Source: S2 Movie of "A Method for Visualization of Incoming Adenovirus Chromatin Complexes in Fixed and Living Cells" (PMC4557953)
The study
The authors develop tools to image incoming adenovirus genomes, which are packed with viral core protein VII, in host cells. One tool is fluorescently tagged TAF-I, a cellular chromatin protein that binds protein VII.

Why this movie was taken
It is the mutant counterpart of a movie with wild-type EGFP-TAF-Iβ. Living human U2OS cells transiently express EGFP-TAF-Iβ PME, a dimerization mutant (green, left panels). Top row: mock-infected cell ("Mock"). Bottom row: cell infected with Alexa594-labelled Ad5-GFP, a replication-deficient E1-deleted vector, filmed from 3 h post infection ("3 hpi"). Right panels: labelled virus particles (magenta). Spinning-disk confocal, 100x objective, 37°C, about 24 h after transfection; one frame every 3 s for 3 min. No clock is printed (the label gives only the infection stage) and no scale bar is given.

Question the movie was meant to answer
How is the mutant TAF-Iβ distributed in living cells with and without virus, and does its distribution change over the recording?

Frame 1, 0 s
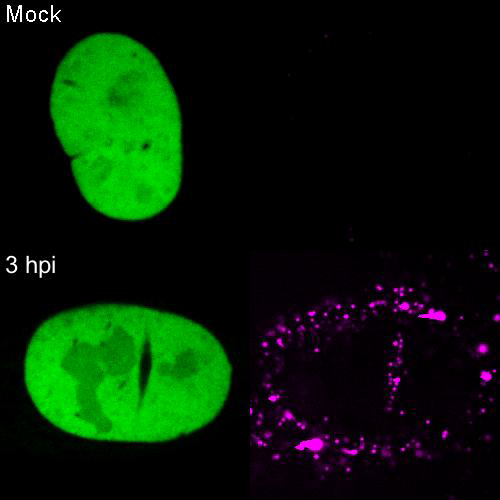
Two human U2OS nuclei are being used to ask whether a chromatin protein that cannot dimerize still gathers on incoming adenovirus genomes. TAF-Iβ (SET) is a histone chaperone that normally works as a dimer and binds protein VII, the basic protein packing adenoviral DNA. From other work, capsids travel along microtubules to the nucleus, dock at nuclear pores and come apart there, and the DNA–protein VII complex is imported while most capsid protein stays outside. The Alexa594 dye therefore reports mainly capsids; imported genomes would show only if EGFP-TAF-Iβ concentrated on them as spots.

At this moment the PME mutant fills the nucleoplasm of both cells almost evenly, with little signal in the cytoplasm. It is less abundant in compartments that are probably nucleoli, which are large and lobed in the infected nucleus, and neither nucleus shows distinct bright foci. The infected cell is already heavily loaded with virus: capsids crowd around the nucleus, some in large clusters, and a row of them matches a slit that lacks TAF-Iβ. That slit is probably a cytoplasm-filled fold of the nuclear envelope, so these capsids are likely at the nuclear surface rather than in the nucleoplasm. Whether genomes have entered cannot be seen directly.

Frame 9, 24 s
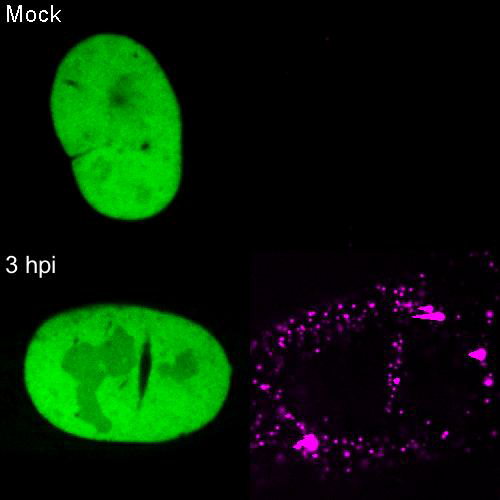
The mutant TAF-Iβ keeps its even nucleoplasmic distribution while part of the virus population keeps moving outside the nucleus. No foci form in either nucleus, and the probable nucleoli stay depleted. In the mock nucleus, the envelope cleft reaches further inward, probably because of a slight change in nuclear shape or focal plane.

Capsids in the slit almost all hold their positions, which fits particles tethered to the nuclear envelope, probably at pores, although confinement in the narrow fold could also hold them. By contrast, a cluster above the nucleus appears to move up to a larger one within about 9 s and stays beside it. Another body below the nucleus shifts toward the large cluster there and is lost by 21 s, having either merged or left the focal plane. These brighter bodies are probably vesicles carrying many virions, or aggregates, moved by motors. Their parallel tails are likely detector smear, not real elongation.

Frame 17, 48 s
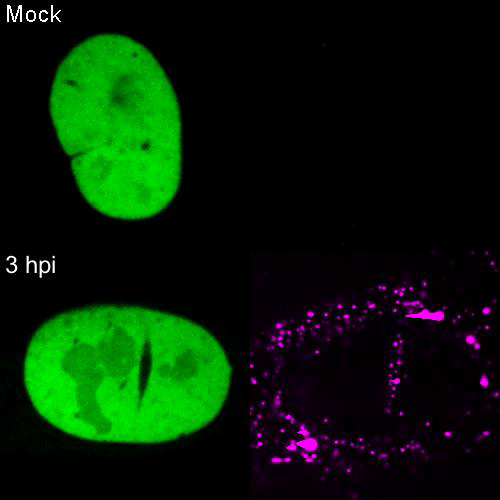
The mutant TAF-Iβ stays evenly spread in both nucleoplasms with no foci, and the probable nucleoli keep their outlines. This is what weak or absent retention on viral chromatin would look like, but it would look the same if no genomes had yet been imported in this plane.

Outside the nucleus, the large virus-containing bodies are rearranging in short bursts. The smaller body beside the large cluster above the nucleus is no longer separate by 33 s, so it has merged, come to overlap or left focus. At the blunt right end of the nucleus, a body shifts upward between 27 and 33 s, appears elongated, then stays nearby with a double-lobed shape. Such stop-and-go steps fit motor-driven vesicles or aggregates. More bright bodies appear around the lower cluster from about 39 s, either transported there or entering the focal plane.

Capsids in the slit keep their order and spacing, strengthening the case for tethering or tight confinement.

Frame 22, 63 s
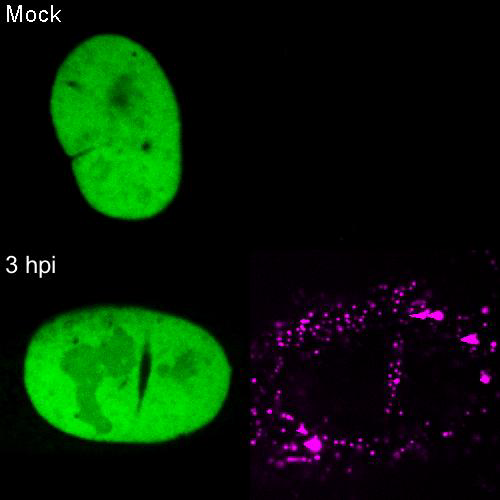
The mutant TAF-Iβ still forms no foci in either nucleus after a minute, but the infected nucleus now presents a slightly different surface to the section. Along its upper rim the TAF-Iβ signal falls by about 15% between 57 and 63 s while the nuclear interior stays constant. From about 57 s more capsids are also visible along this rim and a few in the slit, and the smaller probable nucleolus blurs. The section probably now grazes the nuclear envelope on that side, through a slight focal shift, tilt or shape change, which explains the extra capsids better than new arrivals.

Outside the nucleus, the double-lobed body near its blunt end proves to be two objects. The smaller lobe separates and travels away from the nucleus between 48 and 54 s, covering about a tenth of the nucleus's length, then stays almost still. This short, directed run suggests kinesin-type transport, though the movie shows neither microtubules nor motors. The larger body shifts slightly and returns, then brightens by 63 s. Smaller bodies beside the lower cluster are lost by about 54 s, having merged, moved off or left focus.

The slit capsids seen earlier hold their order, still consistent with tethering or confinement.

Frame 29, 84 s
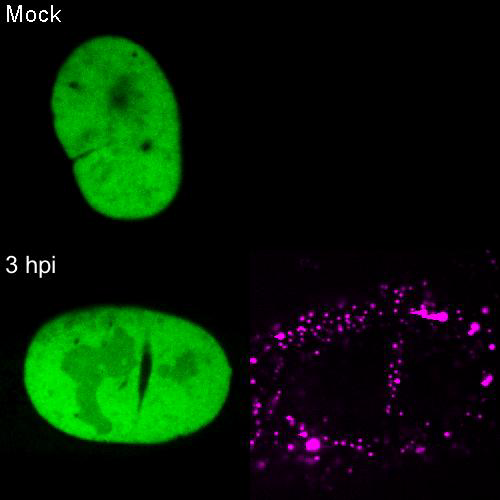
The mutant TAF-Iβ remains without foci in both nuclei after almost a minute and a half. The mock nucleus dims by about 13% between 63 and 84 s, with an abrupt step at 84 s, while a blurred depleted zone near its centre darkens further. Bleaching alone would not deepen one zone or act so abruptly, so a shift of the section, perhaps into a dent of the nuclear surface, is more likely than loss or redistribution of the protein. The interior of the infected nucleus keeps its brightness. Its smaller probable nucleolus is sharper again, but its upper rim stays dimmed, as if still cut close to the envelope.

Outside the infected nucleus, the large virus-containing body near the blunt end holds still until 72 s, then by 78 s has shifted up and slightly outward and dimmed. It brightens again by 84 s as a lobed object close by. A short transport step that carried it partly out of focus and back is likely, though a second body may have joined it. At the opposite end of the upper rim, a bright body appears abruptly at 69 s and then stays, having arrived or come into focus. The elongated bodies below the lower cluster fade over the interval.

Slit capsids keep their order throughout this activity, so tethering or confinement still fits, and the mobile population is mainly the larger cytoplasmic bodies.

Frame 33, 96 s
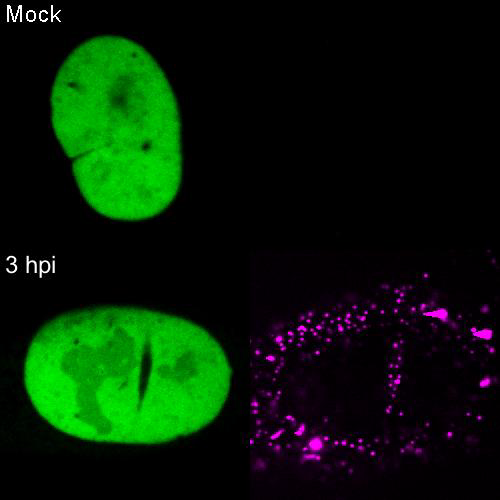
The mutant TAF-Iβ still shows no distinct foci in either nucleus at just over a minute and a half. The mock nucleus regains most of the brightness it lost by 84 s, which fits a passing focal change rather than bleaching or loss of protein. In the infected nucleus the interior is unchanged and the probable nucleoli remain depleted; the smaller one looks more lobed, more likely from slight focal drift than remodelling. The upper rim begins to dim again at 96 s.

The cytoplasmic virus traffic continues in both directions. Near the blunt end, the lobed body rounds up by 90 s, then jumps a short way outward within 3 s, with a smaller particle left beside it by 96 s. At the opposite end of the nucleus, a body appears to move inward toward the nuclear edge, mostly between 84 and 90 s, then pauses. Opposite runs fit vesicles or aggregates that engage kinesin or dynein on microtubules, both of which move incoming adenovirus capsids in other human cells (PMC5983873), though neither motor is visible here.

Elongated bodies reappear beside and below the lower cluster from 87 to 90 s, so their earlier fading was at least partly reversible, perhaps movement in and out of focus. Slit capsids keep their order, consistent with tethering or confinement.

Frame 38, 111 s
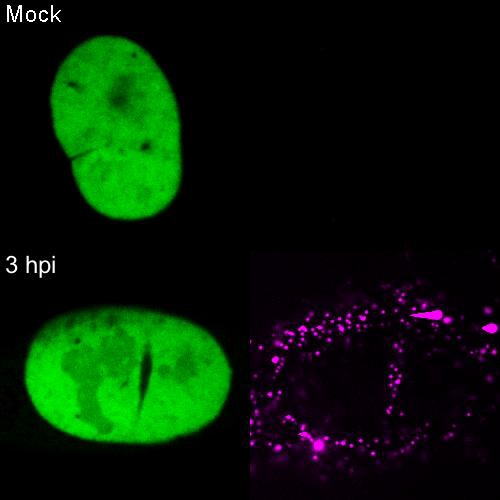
The mutant TAF-Iβ forms no foci in either nucleus by 111 s, but the infected nucleus loses signal along its upper side. The left part of that rim dims by about a quarter between 96 and 111 s, with dark pits where capsids lie, while the interior and the lower rim keep their brightness. Because only one flank changes, the nucleus has probably tilted or flattened there, or its sloping surface has drifted across the focal plane, so that the section passes through the envelope and the capsids on it. A selective loss of TAF-Iβ is less likely. Capsids at the slit end nearest this rim fade; the others hold their order.

Outside the infected nucleus, a bright virus-containing body beyond the blunt end comes apart. It shifts upward and elongates by 102 s, and by 105 s two bodies are separate: one sits nearer several small particles, while the other stays behind and dims. Either a vesicle or aggregate was pulled apart, or two neighbouring cargoes stopped overlapping. The larger body above them steps outward and upward mainly between 99 and 102 s, then nearly pauses, again fitting intermittent motor transport.

From 105 s the elongated bodies below the lower cluster fade, a smaller body brightens beside the upper cluster, and capsids trace more of the lower nuclear rim. The changing focal plane probably explains much of this, rather than new docking.

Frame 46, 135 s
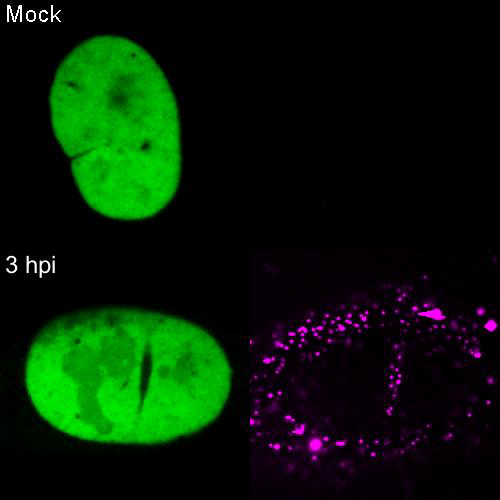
The mutant TAF-Iβ forms no foci past two minutes, and the probable nucleoli stay depleted. The upper rim of the infected nucleus remains dim and pitted by capsids, with little further change, while the interior is steady. Even where the section now passes close to the envelope, retention on viral chromatin is not seen.

At the blunt end of the infected nucleus, a virus-containing body that sat just outside at 114–117 s runs toward the nucleus, appears elongated at 120 s, and reaches the nuclear edge at 123 s. It covers about a tenth of the nucleus's length in some 6 s, as expected of a dynein-type run, although the motor is not visible. It then slips back outward by roughly a third of that distance by 129 s and stays, so it was not captured where it first stopped. A rounder body farther out steps toward the nucleus between 117 and 120 s and then holds its position, while the large body nearby shifts only slightly.

The link between the lower cluster and its smaller neighbour is lost by 120 s, so these were probably separate cargoes touching or overlapping. The small companion of the upper cluster moves away from it between 123 and 129 s and dims as it goes, so it has probably travelled partly out of focus. Most slit capsids still hold their order.

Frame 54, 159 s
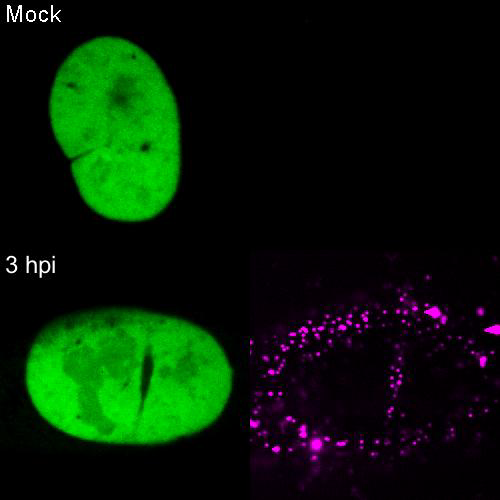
The mutant TAF-Iβ still shows no distinct foci in either nucleus, and the probable nucleoli keep their outlines. After more than two and a half minutes, this dimerization mutant has not visibly concentrated on viral chromatin in this plane. The upper rim of the infected nucleus has dimmed slightly further, with the interior unchanged.

The virus-containing bodies outside the infected nucleus keep moving independently. Beyond the blunt end, the large body wavers until about 144 s, then moves outward, mainly between 147 and 150 s, until the field edge cuts it off. This again fits kinesin-type transport. The body at the nuclear edge resolves into two touching bodies by 138–141 s. They merge or overlap by 147 s, shifting a little downward and outward, then nearly stall. At the opposite end, two bodies are likewise distinct by 141–144 s; the upper one brightens and moves away from the nucleus between 147 and 153 s, while the lower one creeps along the nuclear side. Either cargo separated there, or a second body came into focus before leaving.

The small companion of the upper cluster brightens and drifts back toward it over about 20 s, ending in contact or overlap. It had moved away and dimmed earlier, so this is a short excursion and return, as cargo that switches direction would make. Most slit capsids hold their order despite this nearby traffic, consistent with tethering or confinement.

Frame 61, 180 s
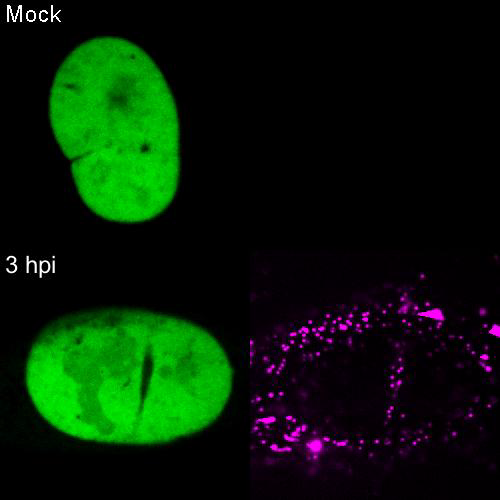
The mutant TAF-Iβ ends the recording without distinct foci in either nucleus and with the probable nucleoli still depleted. The interior of the infected nucleus has kept its brightness throughout, so the protein has not visibly redistributed. Its upper-left rim, however, has lost more than half its signal since the first minute, while capsids crowd over it, probably because the section now grazes the envelope there. In the study's wild-type movie at the same stage, the infected nucleus holds dozens of TAF-Iβ foci from the start, so their absence here fits poor retention of the mutant on protein VII–packed genomes. Without an independent genome marker, failed binding still cannot be told from absent genomes in this cell.

Outside the infected nucleus, the paired bodies at the blunt end become distinct again by 162 s and separate by 168 s. The large body beyond them backs inward until about 165 s, then returns to the field edge, so its outward run was not sustained; alternating opposing motors could explain this. The upper cluster's small companion is no longer separate by 162 s.

Near the opposite end, elongated, partly curved bodies appear from about 168 s and multiply by 180 s. Their curvature is hard to explain by parallel smear; tubular compartments or cargo moving during exposure are possible. Most slit capsids still hold their order and have shifted only as far as the nucleus itself, which favours attachment or tight confinement.

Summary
TAF-Iβ is a histone chaperone that normally works as a dimer and can bind protein VII on incoming adenovirus DNA. Here the dimerization mutant stays diffuse in the nucleoplasm of both cells from 0 to 180 s. It is less abundant in probable nucleoli and forms no distinct foci.

The infected cell is loaded with labelled virus. Many capsids lie along the nuclear rim and in a slit that is probably a cytoplasm-filled fold of the envelope. Most slit capsids keep their order and shift only with the nucleus, which fits tethering, perhaps at pores, or confinement.

Larger virus-containing bodies move in short bursts outside the nucleus. One separates and travels outward at 48–54 s, another pair comes apart by 105 s, one runs to the nuclear edge at 117–123 s and slips back, and a large body moves outward at 147–150 s, then partly reverses. This fits motor-driven vesicles or aggregates. From about 60 s the upper-left rim of the infected nucleus loses TAF-Iβ signal, ending below half, while more capsids show there and the interior stays constant. The section probably comes to graze the envelope on that side, which explains this better than new docking.

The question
The movie answers the distribution question clearly for these two cells and this optical plane. Mutant TAF-Iβ is diffuse and nuclear with or without virus, and shows no redistribution over three minutes. The frames at 0, 48, 96, 135 and 180 s all show this. The rim dimming is confined to one flank, and the mock nucleus dims to 84 s and then partly recovers; both fit a changing optical section better than bleaching.

The wild-type movie gives the comparison. At 3 h its infected nucleus holds dozens of bright TAF-Iβ foci throughout, while its mock nucleus has at most a few. Wild-type TAF-Iβ foci are known to mark imported genomes (PMC6146703), so the mutant's even signal fits poor retention on protein VII–packed genomes. Loss of dimerization need not abolish every interaction: TAF-Iβ lacking its dimerization domain still binds histone H3 in vitro (PMC2676315). Two limits remain. The capsid dye does not show whether genomes had entered this cell. The wild-type section also has capsids spread across the nuclear face, so it probably lies nearer the envelope, where most incoming genomes sit (PMC6146703); yet the mutant shows no foci even along the rim that comes to be cut obliquely. A genome or protein VII marker and more cells are needed.

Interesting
1. Capsids line the probable envelope fold and hold their positions. Folds may bring docking sites deep into the nucleus. I am fairly confident that they are retained, but not that they are at pores. Nucleoporin and lamin labelling with 3D imaging, plus tracking after blocking pore docking, would test this.

2. Large virus-containing bodies pause, run and reverse, while many nuclear-edge capsids hardly move. Some virus may still be in endosomes or lysosomes at 3 h. Movement is clear, but identity is uncertain. Endosome markers, a membrane-penetration assay, and nocodazole or motor inhibition would separate vesicles from free aggregates.

3. Elongated bodies come and go near the lower cluster, at about 45–70 s and 87–102 s, and partly curved ones multiply there by 168–180 s. They could be tubular compartments holding virus, or cargo moving during exposure. Confidence is low because focus changes and some bright objects show detector smear. Faster z-stacks with a membrane marker and a different camera would test whether the shape is real.

